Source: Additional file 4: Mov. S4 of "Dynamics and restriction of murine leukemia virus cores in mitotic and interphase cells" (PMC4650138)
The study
The authors use live fluorescence microscopy of cultured cells to follow murine leukemia virus (MLV) particles with GFP-labelled cores, and compare early infection in interphase cells and in cells arrested in mitosis.

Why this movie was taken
It is a reference recording of endosomes, made so that their movement could be compared with that of labelled virus particles inside cells. U/R cells (human U2OS osteosarcoma cells expressing the MLV receptor; the main text says simply U2OS) were transfected with a plasmid expressing the endosome marker FYVE-GFP and filmed two days later. No virus or drug treatment is mentioned for this movie. Green is FYVE-GFP, marking endosomes; here green is not virus. It is a single panel, a magnified view of part of Mov. S3, so individual image pixels are visible. Acquisition was 1 frame per second, 120 frames; the printed clock runs from 00:00 to 01:59 (min:s). Scale bar 1 µm.

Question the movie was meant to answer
How do the FYVE-GFP-marked endosomes in these cells behave over time?

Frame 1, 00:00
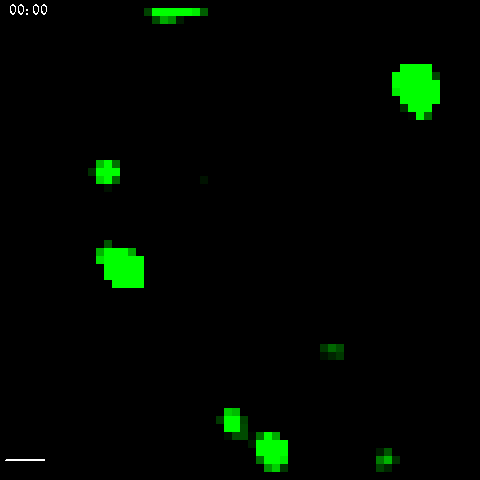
This small patch of cytoplasm in a U2OS-derived cell holds early endosomes, the sorting stations that receive internalised membrane and cargo. Work in other cells shows that the lipid kinase Vps34, recruited with Rab5, makes PI3P on their cytosolic face. FYVE domains bind that lipid, so FYVE-GFP reports PI3P-rich membrane rather than cargo or, here, virus. Endosomes typically alternate between confined jiggling in crowded cytoplasm and directed runs on microtubules, driven by dynein toward the cell centre and kinesins toward the periphery; they also fuse, and shed tubules and vesicles. The recording asks how much of this happens in two minutes, as a yardstick for virus particle movement.

At the start, the PI3P-positive compartments are separate and unequal: the largest are about 1.2–1.4 µm across, others about 0.6 µm, and a few are faint. The larger ones could be enlarged or fused endosomes, or clusters too close to resolve; overexpressed FYVE-GFP may also promote clustering, and saturated signal hides any lumen. Faint spots are probably smaller, PI3P-poor or out of focus. Two endosomes lie almost touching near the lower edge, possibly tethered or merely neighbours. A single frame cannot show which are moving.

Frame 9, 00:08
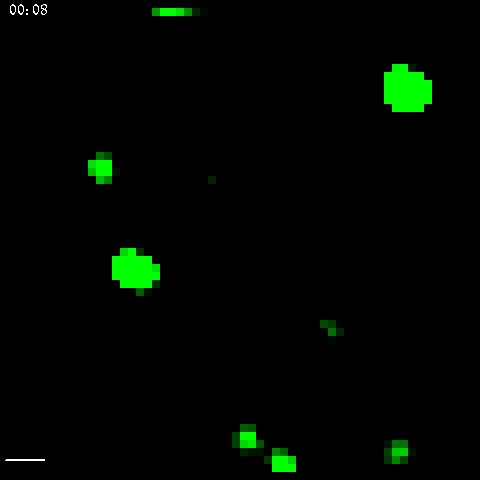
The endosomes are creeping rather than making long runs: over eight seconds each shifts only about 0.2–0.6 µm, and none fuses or visibly divides. Their directions differ, so this is not simply the cell or stage drifting. The faint endosome in the lower right half moves about 0.6 µm upward, mostly in small steps. The large left-hand endosome advances about 0.3 µm to the right, while the other large one and the small upper-left one barely leave their starting positions.

Net speeds below 0.1 µm/s are well under the roughly 1 µm/s of motor-driven endosome runs seen in other cells. Confinement by cytoskeleton, or opposing dynein and kinesin pulling on the same endosome, could explain this; brief motor steps may contribute to the steadier shifts.

The lower pair moves down and to the right together without merging. That fits tethering or a shared track, but local cytoplasmic flow could also carry both; the larger partner is now partly cut off by the crop.

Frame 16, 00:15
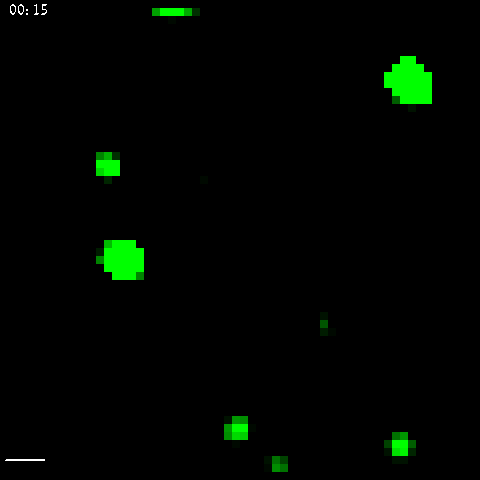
The endosomes still make no long runs, but they reverse direction and at least one takes a quick step. The smaller member of the lower pair drifts down until about 00:10, dims at 00:12, then recovers and jumps back up and left by roughly 0.5 µm between 00:14 and 00:15. That speed is within the range of microtubule motors, so a brief dynein or kinesin pull is plausible; one step cannot identify the motor or exclude recoil of a strained cytoskeleton. The lower-right endosome does not move with it, which argues against stage drift.

The pair looks wider apart here mainly because the crop clips the partner and this view suppresses weak signal. In the uncropped recording of the same cell (Mov. S3) they also part, from about 1.3 to 1.9 µm, but dim signal still spans the gap. A membrane neck or tether therefore remains possible, though blur between near neighbours contributes.

The large left-hand endosome also reverses, losing its earlier rightward gain, as expected for a confined organelle or opposing motors. The large upper-right one strays about 0.5 µm left by 00:11 and comes back.

The faint endosome nearly vanishes at 00:14 and returns a second later. Movement through focus explains this better than PI3P being lost and remade.

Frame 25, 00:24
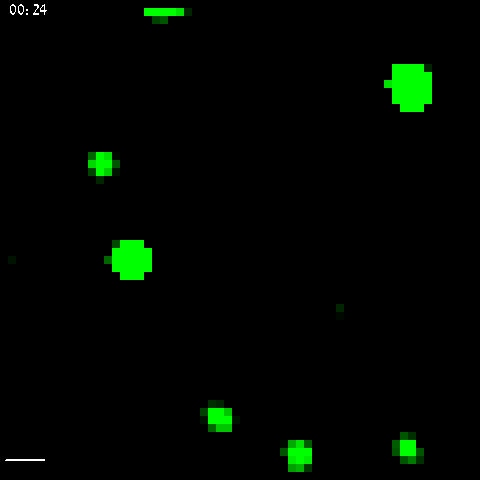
The smaller endosome of the lower pair behaves as if tied to its partner: it is pulled away and springs back twice. It shifts about 0.5 µm up and left within a second by 00:16, drifts back down and right while dimming, then moves out again, bright, between 00:22 and 00:24. In the uncropped recording (Mov. S3), where the partner is complete, they are about 2.5 µm apart at 00:16, with a thin, faint strand between them; they close to about 1.5–1.7 µm, and dim signal still links them until 00:23.

A membrane tubule stretched by motors on the smaller endosome would explain both the strand and the return. Opposing motors on one track, or an elastic cytoskeletal link, remain possible, and the strand is near the detection limit. At 00:24, about 2.2 µm apart, the link is no longer clear, so it may be giving way.

The partner edges right by about 0.5 µm and comes more fully into view. Because the smaller endosome's dimming reverses, movement out of focus explains it better than bleaching or PI3P turnover.

The large endosomes and the small upper-left one wander by only about 0.2–0.3 µm, without visible fusion or budding. The faint one flickers near the detection limit, so its apparent movement is uncertain.

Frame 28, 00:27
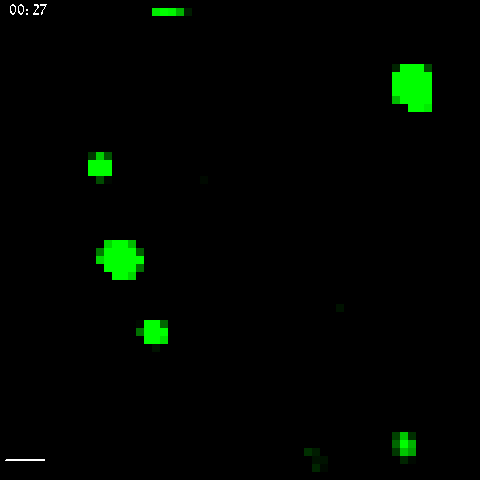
The smaller lower endosome breaks away and makes the first sustained run of the recording, probably hauled along a microtubule by dynein or kinesin. It covers about 2.7 µm up and to the left in three seconds, in nearly collinear steps of roughly 0.8–1 µm each second. That averages 0.9 µm/s, close to motor-driven speeds measured in other cells. The large upper-right endosome stays put, so neither stage drift nor bulk flow explains the run. Without a marked nucleus or microtubules, its direction does not identify the motor.

The run continues the direction of its earlier excursions, away from the former partner, and in the uncropped recording (Mov. S3) no signal links the two from 00:25. The probable reading is that motors won against a tether, perhaps by cutting a membrane tubule; motor tension is thought to aid scission in this way (PMC4021352). A tether that let go without any membrane cut would look the same.

It stays compact and bright, and stops short of the large left-hand endosome, which creeps about 0.3 µm left; no contact is visible. The former partner fades over the same three seconds while edging right; in Mov. S3 it persists as a dimmer, broader spot, so it is leaving focus rather than disappearing.

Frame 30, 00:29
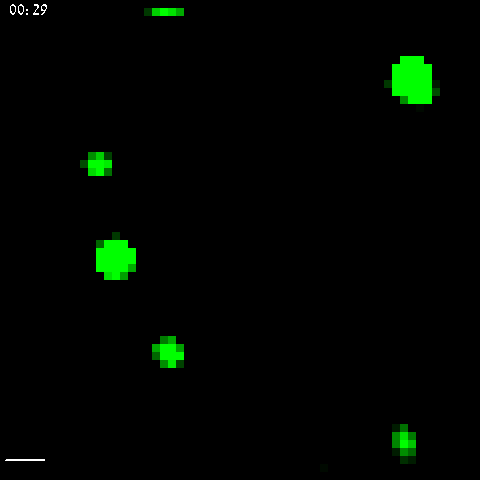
The endosome that ran has stopped and is now backing up, so the burst of transport lasted only a few seconds. It retreats about 0.6 µm down and to the right, roughly opposite to its run: about 0.2 µm in the first second and 0.4 µm in the next. This is slower than the 0.9 µm/s outward trip. A motor of opposite polarity taking over on the same microtubule would fit, and bidirectional endosome transport is well known from other cells. Detachment followed by recoil of a strained cytoskeleton is also possible, although the retreat speeds up rather than decays.

It ends about 2.7 µm from the large left-hand endosome, up from 2.0 µm, so this first approach leads to no docking or fusion. The large endosomes move only 0.1–0.2 µm, in different directions.

The former partner all but disappears here, but the more sensitive uncropped recording (Mov. S3) still shows it as a dim, broad spot at the lower margin. It has gone out of focus, and wholesale PI3P loss is unlikely.

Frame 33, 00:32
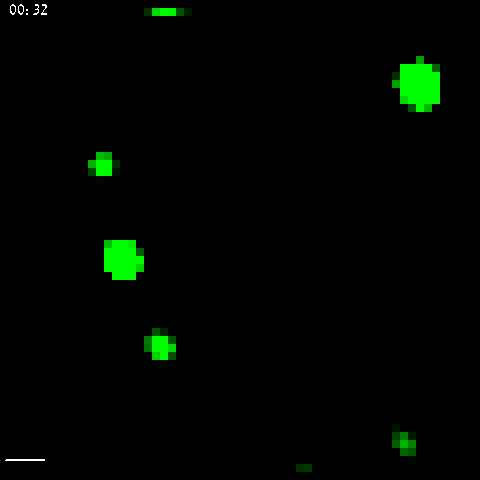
The endosome that ran has stopped backing up and settled into slow, uneven movement, so its transport engagement has probably lapsed or its motors have reached a stalemate. It edges up and left, pauses, then edges on again, for a net of only about 0.25 µm in three seconds, roughly a tenth of its run speed. It remains some 2.4 µm from the large left-hand endosome, so a pause or local confinement fits better than a second run or a docking approach.

The two large endosomes and the small upper-left one shift rightward by 0.1–0.2 µm. Slight shared cytoplasmic or sample drift could contribute, although the runner moves the opposite way and the dimming lower-right endosome holds its position.

A weak signal at the lower crop edge becomes clearer by 00:31–00:32. The uncropped recording (Mov. S3) follows it without a break as the former partner: now dim, broad and nearly stationary, half outside the crop. It has therefore kept its PI3P and only left focus; its apparent half-micrometre shift here mostly reflects which edge of it is visible.

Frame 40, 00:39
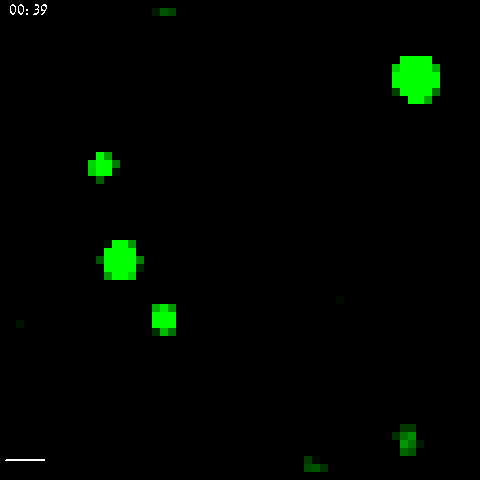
The endosome that ran earlier idles for about six seconds, then takes another quick step, so its link to a motor or track was probably not lost for good. It drifts a net 0.2 µm or so until 00:38, then moves about 0.5 µm upward in one second. The small upper-left endosome shifts slightly the other way, arguing against stage drift. A motor re-engaging, or winning a stalemate, would fit; release of cytoskeletal strain could also produce one step. It now lies about 1.9 µm, centre to centre, from the large left-hand endosome, its closest approach yet, but still without contact.

The large endosomes stay within about 0.2 µm. The former partner at the lower edge flickers at the margin of focus and field. The signal at the upper edge dims at 00:38; it is only the rim of a very large endosome lying mostly above the crop, which is creeping out of view and keeps its brightness in the uncropped recording (Mov. S3). A very faint spot recurs at the far left, probably a small or PI3P-poor vesicle near the detection limit.

The lower-right endosome has become slightly elongated since about 00:34 and begins to move up and left in the last second, by roughly 0.5 µm.

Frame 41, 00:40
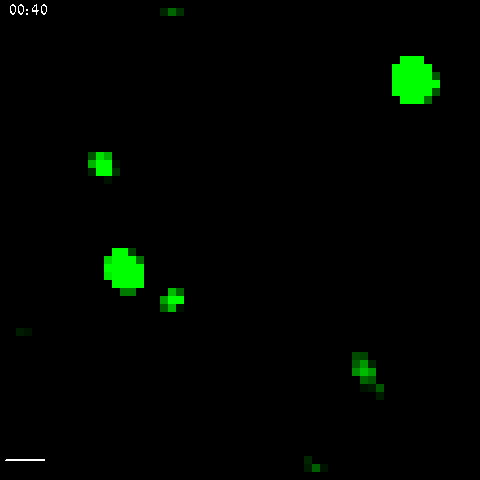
The lower-right endosome, nearly stationary until a second ago, jumps about 2 µm up and to the left in one second, the fastest step so far. Faster bursts than this are reported for early endosomes in other cells (PMC3167862), so a dynein or kinesin pull along a microtubule is plausible. It is drawn out along the direction of travel, to about 1.6 µm. Some of this may be blur during the exposure, but it was already slightly elongated on nearly this axis while hardly moving, so a stretched or tubular endosome is likely. The uncropped recording (Mov. S3) shows one such object leaving the old place and one at the new, which favours a real move over two endosomes swapping focus.

The earlier runner takes a second quick step, about 0.5 µm up and slightly right, while the large left-hand endosome moves about 0.3 µm down and right. Their centres are now about 1.4 µm apart, close enough for their signals to overlap in Mov. S3; the dark gap here is exaggerated because this view suppresses dim signal beside bright objects. They may be touching, but are still two bodies. The large upper-right endosome barely moves, so stage drift does not explain these steps.

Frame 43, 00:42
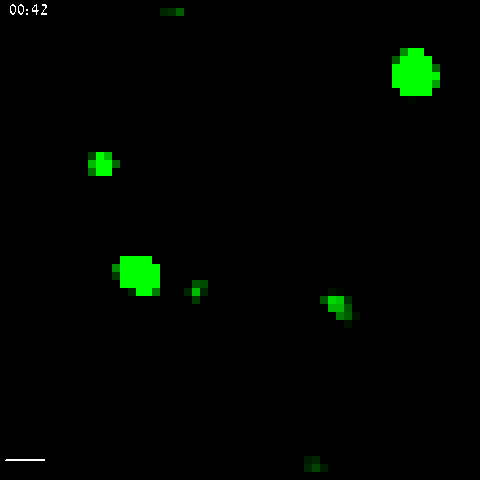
The lower-right endosome keeps travelling, so its jump was the start of a motor-driven run. It covers about 0.6 and then 1.1 µm per second, up and increasingly left, within reported microtubule-transport speeds. It stays elongated, about 1.6 µm long, roughly along its path and, by 00:42, has a brighter leading end and a fainter tail. Motors drawing out an already elongated endosome or tubule would fit; motion blur may add to the length, and no piece visibly separates.

The earlier runner moves about 0.65 µm right and slightly up, mostly in the first second, while dimming. The large left-hand endosome follows by about 0.4 µm, extending its largest steady shift so far. In the uncropped recording (Mov. S3) the runner sits against the leading side of the large endosome, with dim signal between them, so the two may already be docked; blur from close neighbours could also fill that gap. Moving together in the same direction also suits a link or a shared track. The nearby small upper-left endosome stays put, excluding whole-field drift.

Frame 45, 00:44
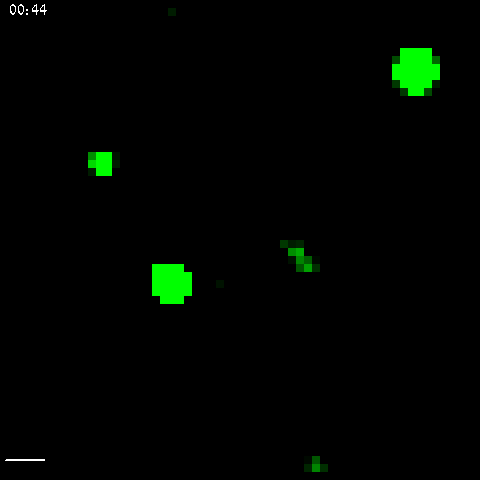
The large left-hand endosome makes its first clear directed move, with the earlier runner attached at its leading side, so the two travel as one unit. The pair speeds up from about 0.3 to 0.6 µm/s, going right and slightly down, while the other large endosome and the small upper-left one stay put. A microtubule motor pull is probable; as the small endosome leads, its motors may be towing the larger one, though motors on either could do this.

The runner fades to a trace here by 00:44, but this view suppresses dim signal beside bright objects. In the uncropped recording (Mov. S3) it is plainly present at 00:44, with no dark gap left between it and the large endosome. Contact, and so docking, is the best reading. Whether the membranes have fused cannot be told at this resolution, and overlap in depth is not fully excluded.

The lower-right endosome continues up and left, covering about 1.6 µm in two seconds, opposite in horizontal direction, which argues against broad flow. It dims into a thin streak with two brighter spots by 00:44. An elongated or tubular endosome could look like this, as could motion blur or two closely spaced vesicles; no separation is visible.

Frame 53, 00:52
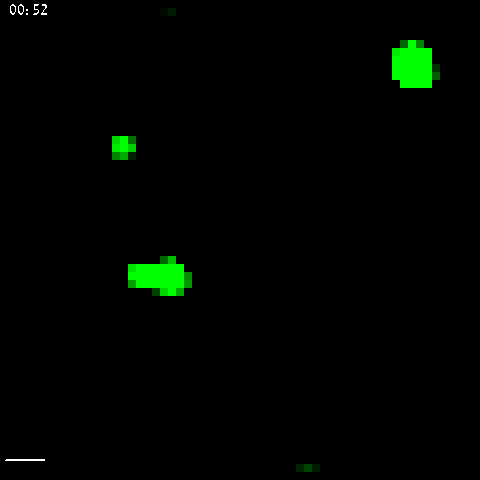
The small runner merges into the large left-hand endosome, which stops travelling right by about 00:47–00:48 and is then drawn out leftward. In the uncropped recording (Mov. S3) the runner stays as a bulge on the leading side until about 00:47 and is no longer distinguishable by 00:48, while the combined body is brighter than the large endosome was before contact, by roughly the runner's own signal or somewhat more. Docking followed by fusion is probable; a tight, unfused pair or overlap in depth remains possible, and focus changes blur the intensity comparison.

The pull then seems to reverse: length grows from about 1.2 to 1.7 µm by 00:52, with a narrower left half. Motors dragging membrane into a broad protrusion would fit; so would two docked endosomes sliding apart. No gap opens, so this is not fission.

The lower-right endosome continues its run, covering about 4.7 µm up and left by 00:51 at roughly 0.7 µm/s, with a slower stretch midway. This persistence strongly favours microtubule transport. It stays mostly elongated without splitting and falls below detection at 00:52, probably out of focus.

The small upper-left endosome, long nearly stationary, steps about 0.6 µm up and right at 00:52. The large upper-right one barely shifts, so stage drift is unlikely.

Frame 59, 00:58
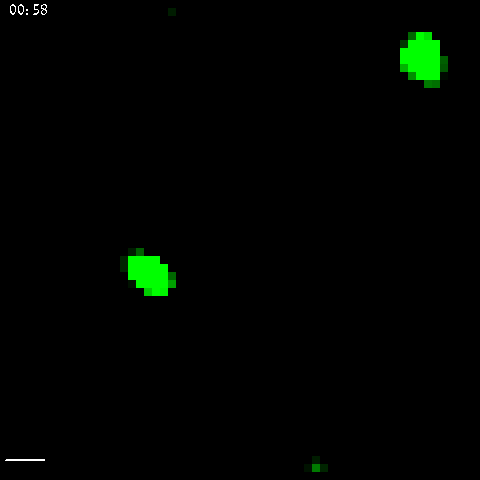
The small upper-left endosome leaves its long confinement and makes a directed run, probably pulled along a microtubule; its step at 00:52 now looks like the start. It travels about 2.3 µm upward by 00:56, fluctuating between roughly 0.3 and 0.9 µm/s, while dimming in this view. In the uncropped recording (Mov. S3) it reaches a very large endosome just above the crop: at 00:57 a small bump sits on that endosome's lower rim, which is the signal at the upper edge here, and by 00:58 no separate spot remains. It may have docked and fused, or slipped beneath out of focus; the host is too bright to show any gain.

The large left-hand endosome ends its stretch without fission. Its left end holds while its right end draws in about 0.4 µm, mostly after 00:56, leaving a shorter, tilted body. The rear probably recoils toward an anchored or motor-held front; reorientation of two docked parts could also shorten its profile.

The large upper-right endosome shifts about 0.3 µm, mainly in one upward step at 00:55. Slight shared drift may contribute, but cannot explain the small endosome's run.

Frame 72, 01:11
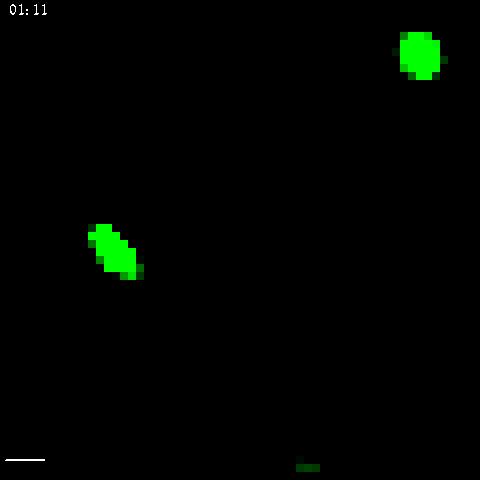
The large left-hand endosome idles for about ten seconds and is then hauled off again, probably by a microtubule motor gaining the upper hand. It steps about 0.5 µm left by 01:02, pauses and partly slips back, then moves roughly 1 µm up and left between 01:09 and 01:11. This burst, about 0.5 µm/s, is similar in speed to the rightward run and roughly opposite in direction, supporting bidirectional transport. The body may now include the small endosome it met, so motors brought by either could be acting.

As it moves, the endosome narrows and lengthens from about 1.5 to 1.8 µm, with its long axis turned along the path. Its front advances slightly farther than its rear, as expected if motors pull mainly at the leading end; blur may add to the stretch. It remains one continuous body, without visible fission.

The large upper-right endosome only jiggles, excluding whole-field drift as the cause. The rim of the very large endosome above the crop slips out of view, while the out-of-focus former partner at the lower edge flickers.

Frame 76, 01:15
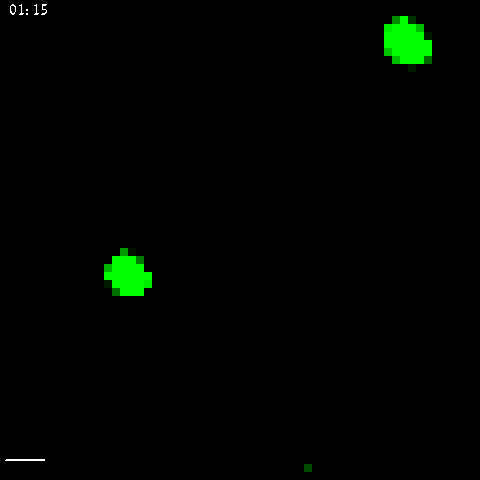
The large left-hand endosome loses its hold at the leading end and springs back, so the leftward haul ends in recoil. Its front withdraws about 0.3–0.4 µm by 01:12 while its rear hardly shifts, and the body shortens from about 1.8 to 1.4 µm by 01:13 and is nearly round by 01:15. That order fits motors letting go at the front and membrane tension restoring the shape, though less motion blur may add to the rounding. The whole endosome then slips down and right, mainly by 01:14, and nearly stops, having given back about 0.7 µm. Cytoskeletal recoil or a brief opposing motor pull could cause this. Its recovery as one body, without visible fission, favours reversible stretching, but a tight cluster could also re-pack.

The large upper-right endosome, so far only jiggling, steps about 0.5 µm up and left between 01:14 and 01:15. The left-hand endosome barely moves in that second, excluding stage drift; a motor pull is plausible, but one step cannot establish a run.

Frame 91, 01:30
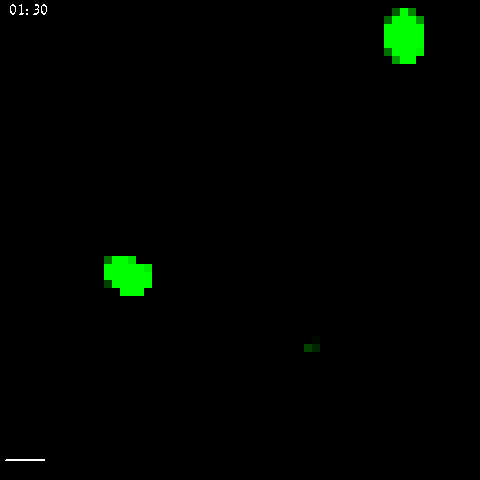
The large upper-right endosome fails to turn its step at 01:15 into a run. It shifts about 0.6–0.7 µm further left and slightly up by 01:20, then returns about 0.5 µm rightward by 01:22 and stays there. This out-and-back movement fits a motor pull that loses to an elastic tether or an opposing motor. The left-hand endosome shifts slightly in the same directions, so weak shared drift may contribute, but its movement of about 0.2 µm is too small to explain the whole excursion. The upper-right body also changes from a slanted to a more upright oval, probably by turning or deforming, though the crop edge may clip it.

The left-hand endosome remains confined within about 0.3 µm, without a new run, fission or fusion.

A very faint spot recurs at nearly the same place in the lower right from 01:22 onward, probably a small or PI3P-poor endosome held near the detection limit. Another shows above it only at 01:28 here, but the uncropped recording (Mov. S3) has a very faint spot at that place throughout, so it surfaces from below detection and is not budding.

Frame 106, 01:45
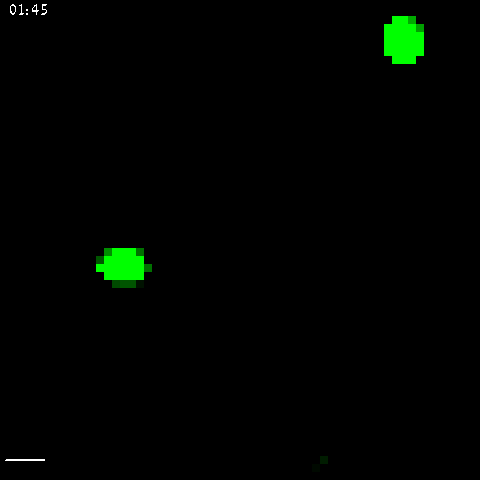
Both large endosomes are in a resting phase, held in place for the whole 15 seconds, so confinement rather than transport is their usual state here. The left-hand one wanders up, slips partly back by 01:40 and rises again, for a net of only about 0.25 µm. The upper-right one moves about 0.1 µm the other way, so shared drift cannot account for both. Earlier runs show that the left-hand endosome can be hauled, so its motors are probably disengaged, balanced against each other or opposed by a cytoskeletal tether; the movie cannot separate these. Its outline tilts and rounds slightly, without fission or fusion.

The out-of-focus endosome at the lower edge, the former partner of the first runner, stays within about 0.3 µm while brightening and dimming, and has nearly gone here by 01:45. It persists throughout in the uncropped recording (Mov. S3), so it is hovering at the detection limit; slow movement through focus would explain this, and complete PI3P loss is unlikely. The very faint spot above it flickers out and briefly returns nearby, too weak to track as movement.

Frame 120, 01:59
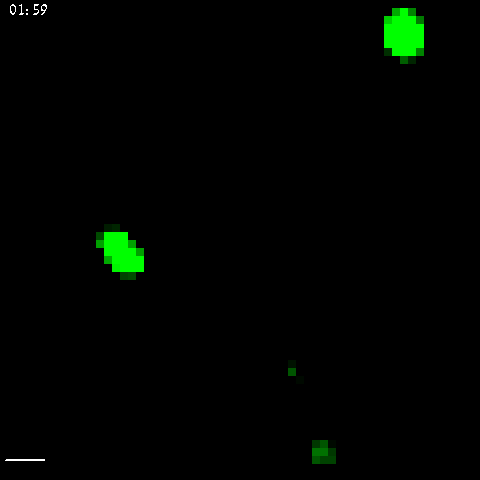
The large left-hand endosome stays confined but takes up an oblique, elongated shape, probably under opposing pulls from motors or tethers. By 01:50 it has changed from a rounded body to an oval of about 1.4 by 0.9 µm, and it holds that form to the end while barely travelling, so motion blur cannot be the main cause. Two docked parts turning or re-packing would look similar, and no fission shows. It wobbles by about 0.2 µm, then shifts 0.4–0.5 µm up and left in the last two seconds, too little to call a run. The large upper-right endosome rises only about 0.1 µm.

The lower-edge endosome brightens unevenly in place, supporting movement through focus, while the spot above it remains too faint to track.

Over two minutes, these endosomes mostly stay confined, with short, reversible runs of about 0.5–1 µm/s, consistent with intermittent microtubule transport. One small endosome probably parted from a neighbour and later joined the large left-hand one, though membrane fission and fusion themselves were not resolved.

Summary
FYVE-GFP marks PI3P-rich early endosomes, which in other cells are moved along microtubules by dynein and kinesin. Here they mostly jiggled locally, interrupted by short runs. One small endosome, apparently linked to a neighbour by a faint strand, shuttled from 00:14, broke away at about 00:24 and ran 2.7 µm at 0.9 µm/s until 00:27, then backed up and idled. At 00:39–00:44 it closed on the large left-hand endosome, came into contact, travelled right with it, and was indistinguishable from it by 00:48, probably docked or fused. An elongated lower-right endosome jumped 2 µm at 00:40 and kept running until 00:51. The small upper-left one, long still, ran upward at 00:52–00:56 and vanished at a very large endosome just above the crop. The left-hand endosome went left at 01:09–01:11, stretching and recoiling, yet ended about 0.4 µm from where it began. Fewer endosomes were visible late on because some joined or passed behind others, left focus or fell below detection. Motors working intermittently against tethers, crowding or each other would explain this behaviour, but microtubules and motors were not labelled.

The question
The movie answers this partly. FYVE-GFP endosomes spend most of their time confined and occasionally make reversible, directed runs of roughly 0.5–1 µm/s. The clearest run is at 00:24–00:27, with reversal by 00:29; the 00:40–00:51 and 01:09–01:15 sequences support it, and 01:30–01:45 shows rest. The uncropped recording (Mov. S3) agrees: only a minority of the endosomes followed throughout ever moved more than about 1.2 µm in three seconds, although tracking favours slow, bright ones. Other studies likewise find mostly short movements with occasional longer, faster ones (PMC3167862). The whole field also creeps steadily upward by about 1 µm in two minutes, roughly 0.01 µm/s: far too slow to explain the runs, but it adds to slow displacements. The limits are a handful of endosomes, one crop, a single focal plane, saturated signal, suppressed dim signal and one-second sampling. The movie cannot identify motors, prove fusion or fission, or say how often they occur. It contains no virus, so comparison with virus particles needs other recordings.

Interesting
1. The large left-hand endosome stretches along its path by 01:11, rounds up by 01:15, and elongates again by 01:59 while barely travelling. Opposing motors or tethers may be pulling on it. I am moderately sure of the shape change, less of the cause; a docked pair could look similar. Super-resolution with labelled microtubules, and nocodazole or dynein inhibition, would test this.

2. Small endosomes made the longer or faster runs, while large ones moved more slowly or stayed confined. Drag or tethering may rise with size. Confidence is low with so few examples; volumetric tracking of many endosomes, at several FYVE-GFP expression levels, would test it.

3. One small endosome seems to part from a neighbour and later join another: a strand at 00:16, a run from 00:24, then contact at about 00:44 and a single, brighter body by 00:48. The small endosome led the joint rightward move, so it may have towed the larger one. I am fairly sure of the contact, less of membrane fission or fusion, because the strand is very faint and a shared outline does not prove mixing. Two-colour cargo mixing with fast volumetric imaging would test this.

